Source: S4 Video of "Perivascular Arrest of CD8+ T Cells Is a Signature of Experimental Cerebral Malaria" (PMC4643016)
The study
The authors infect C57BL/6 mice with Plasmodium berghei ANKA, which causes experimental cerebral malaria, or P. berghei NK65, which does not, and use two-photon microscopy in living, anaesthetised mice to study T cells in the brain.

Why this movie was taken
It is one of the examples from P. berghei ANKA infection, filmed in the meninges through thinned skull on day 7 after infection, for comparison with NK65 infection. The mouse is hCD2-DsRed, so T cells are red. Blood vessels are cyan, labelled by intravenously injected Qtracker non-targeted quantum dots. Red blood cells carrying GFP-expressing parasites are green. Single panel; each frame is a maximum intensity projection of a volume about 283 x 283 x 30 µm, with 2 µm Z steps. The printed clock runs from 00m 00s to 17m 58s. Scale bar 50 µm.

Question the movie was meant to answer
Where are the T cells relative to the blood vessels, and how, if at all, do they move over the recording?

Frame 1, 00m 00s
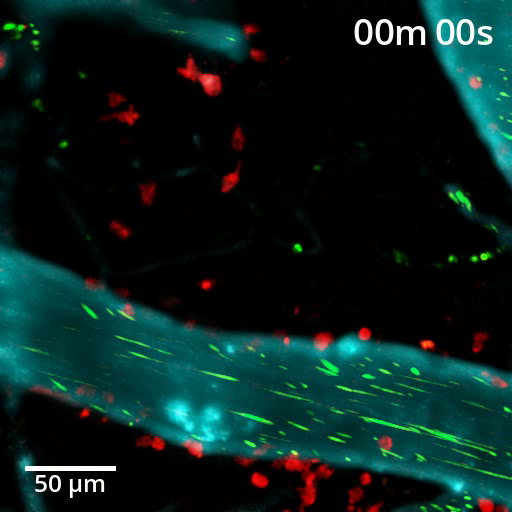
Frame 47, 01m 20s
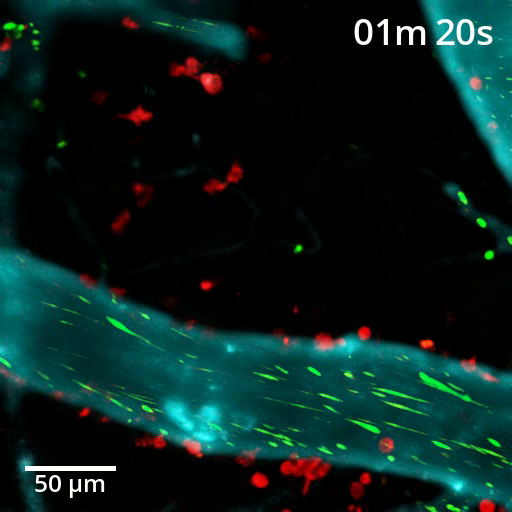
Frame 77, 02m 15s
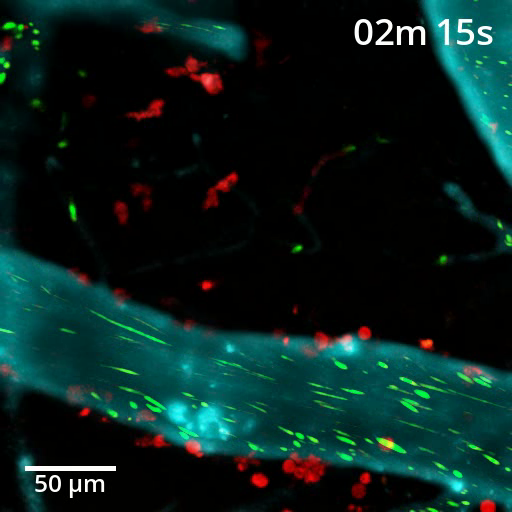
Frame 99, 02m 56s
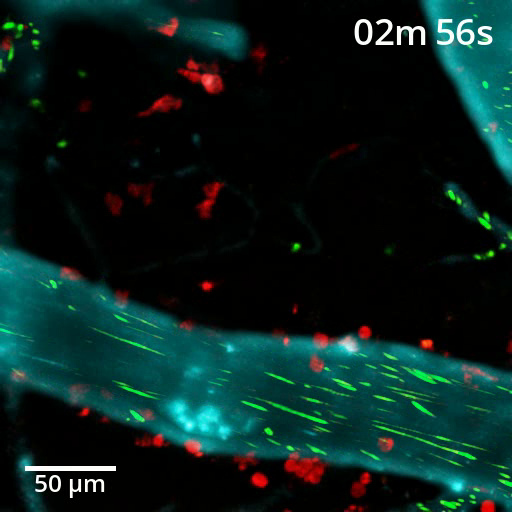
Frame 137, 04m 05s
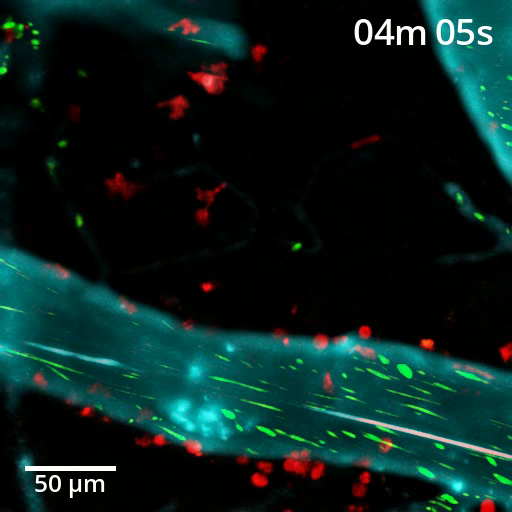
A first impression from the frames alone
A T cell moves from outside the plasma outline to inside it, opposite to the candidate extravasation. Seen: a T cell clearly outside the large vessel at 00m 00s moves steadily to the wall by about 01m 20s. A profile on the same course lies over the quantum-dot plasma by 02m 15s, and is deeper still and fading by 03m 23s, roughly 20 µm in all. Notes followed it only to the wall. Inference: either reverse (abluminal-to-luminal) migration, or crawling over the outer surface above or below the vessel. The second would show that outer-surface paths are in use here, which weakens any claim that crossing the outline means crossing the wall.

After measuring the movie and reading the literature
A T cell slides across a vessel's outline
In a flattened (projected) movie, one T cell beside a brain-surface blood vessel moves across the vessel's edge and a red shape then fades over the vessel; it probably crept around the outside, but the depth data that would show this are missing and nothing shows it entering the blood.

The test that would decide this, slicing the original stack across the wall, cannot be run: only projections exist. What is seen is one T cell crossing a vessel's outline. How it crossed is untested.

The observation is real. The cell starts about 11 µm outside the large vessel and advances at 11-12 µm/min. Its front reaches the outline after about half a minute, and by a little over two minutes no red from it remains outside. A tongue of red then extends inward, separates at 03m 10s from a flattened T cell on the wall, and lingers as faint specks 15-19 µm inside until about six minutes. Repeated frames and drift do not explain it.

For about two minutes the incoming cell and the flattened neighbour form one red shape, so the deep profile could belong to either. The brightness budget falls from two cells to one plus a faint remnant, so one cell, not identified with certainty, largely left view. Bright red also stayed on the wall where the incoming cell had arrived, which keeps the first reader's own refuting case alive for the deeper part of the track.

My preferred reading, about 60%, is crawling round the outside of the vessel. The front slows to about half speed just inside the outline but does not stop; it then continues at ordinary speed, across the vessel rather than along it. Fading would follow if it passed under blood or left the 30 µm slab. An inner-wall crawler would look similar, and the slowing and a narrow stem are compatible with passage through the wall, so true reverse migration is unlikely but not excluded.

In other movies outlines are crossed both ways. Clear inward crossings occur in 2 of 3, both NK65: one cell stays bright over the vessel, the other dims.

The source paper places most T cells outside vessels and masks those inside; in the parts read and six figures viewed it does not describe this event. A later study of the same disease reports CD8+ T cells crawling along luminal and extravascular surfaces. Reverse migration in inflamed brain has been claimed for neutrophils; I found no T cell case.

The useful lesson is modest: in these projections, crossing the outline must not be read as crossing the wall, in either direction. That limits, but does not refute, any extravasation claimed from this movie on outline alone.

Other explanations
Identity exchange (about 35%, overlapping with the above): the incoming cell spreads into the strand at 2-8 µm and the neighbour supplies the deeper profile. For: merged for over 2 min; the strand's left end grows over the incoming cell's position and bright red stays in its columns. Against: the tongue emerges beneath the incoming cell (x 464-476), and the strand ends with about the neighbour's original brightness. If true, 'deeper still' does not apply to the incoming cell, but crossing of the outline does.

True abluminal-to-luminal migration (about 8%). For: ends inside the plasma outline; slowing and stem; reverse migration has been claimed for neutrophils in inflamed brain. Against: no stop at the wall; nothing shows it in the lumen; pink colour proves nothing, as each channel is projected separately.

Drift, repeated frames or noise (under 2%): excluded by checks.

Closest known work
Nearest: PMC5131904 (opened at passages): in the same disease, parasite-specific CD8+ T cells arrest on or slowly crawl along the luminal and extravascular surfaces of cerebral vessels. Same: outer-surface crawling. Different: OT-I cells, compartments scored with 3D surfaces; no single cell followed across an outline in the passages read. Left as new: only this one projected track, with its measurements.
PMC4643016 (source, opened at passages): abluminal, mobile T cells; no crossing described.
PMC7753044 (opened at passages): neutrophil reverse transendothelial migration in LPS-inflamed brain. Same: outside-to-inside course. Different: cell type and disease.
PMC4102563 (opened at passages): monocytes in this disease, no extravasation seen.
PMC9715433 (abstract only, not opened): lymphocytes crawl in a perivascular channel in lymph-node venules.
My seven searches found no T cell re-entry into blood across brain vessels.

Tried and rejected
Pink colour as proof of being in the lumen: rejected, since channels are projected separately. Fading as a simple effect of distance from the edge: rejected, since blobs 12-22 µm inside range from medians of 26-39 up to 176-180, so distance alone does not set brightness. 'No slowing at the wall': rejected after; it halves its speed. Automatic counts as rates: rejected, since tracks can swap cells and several are marginal by eye; the tracker did recover the target cell. ANKA against NK65: too few movies.

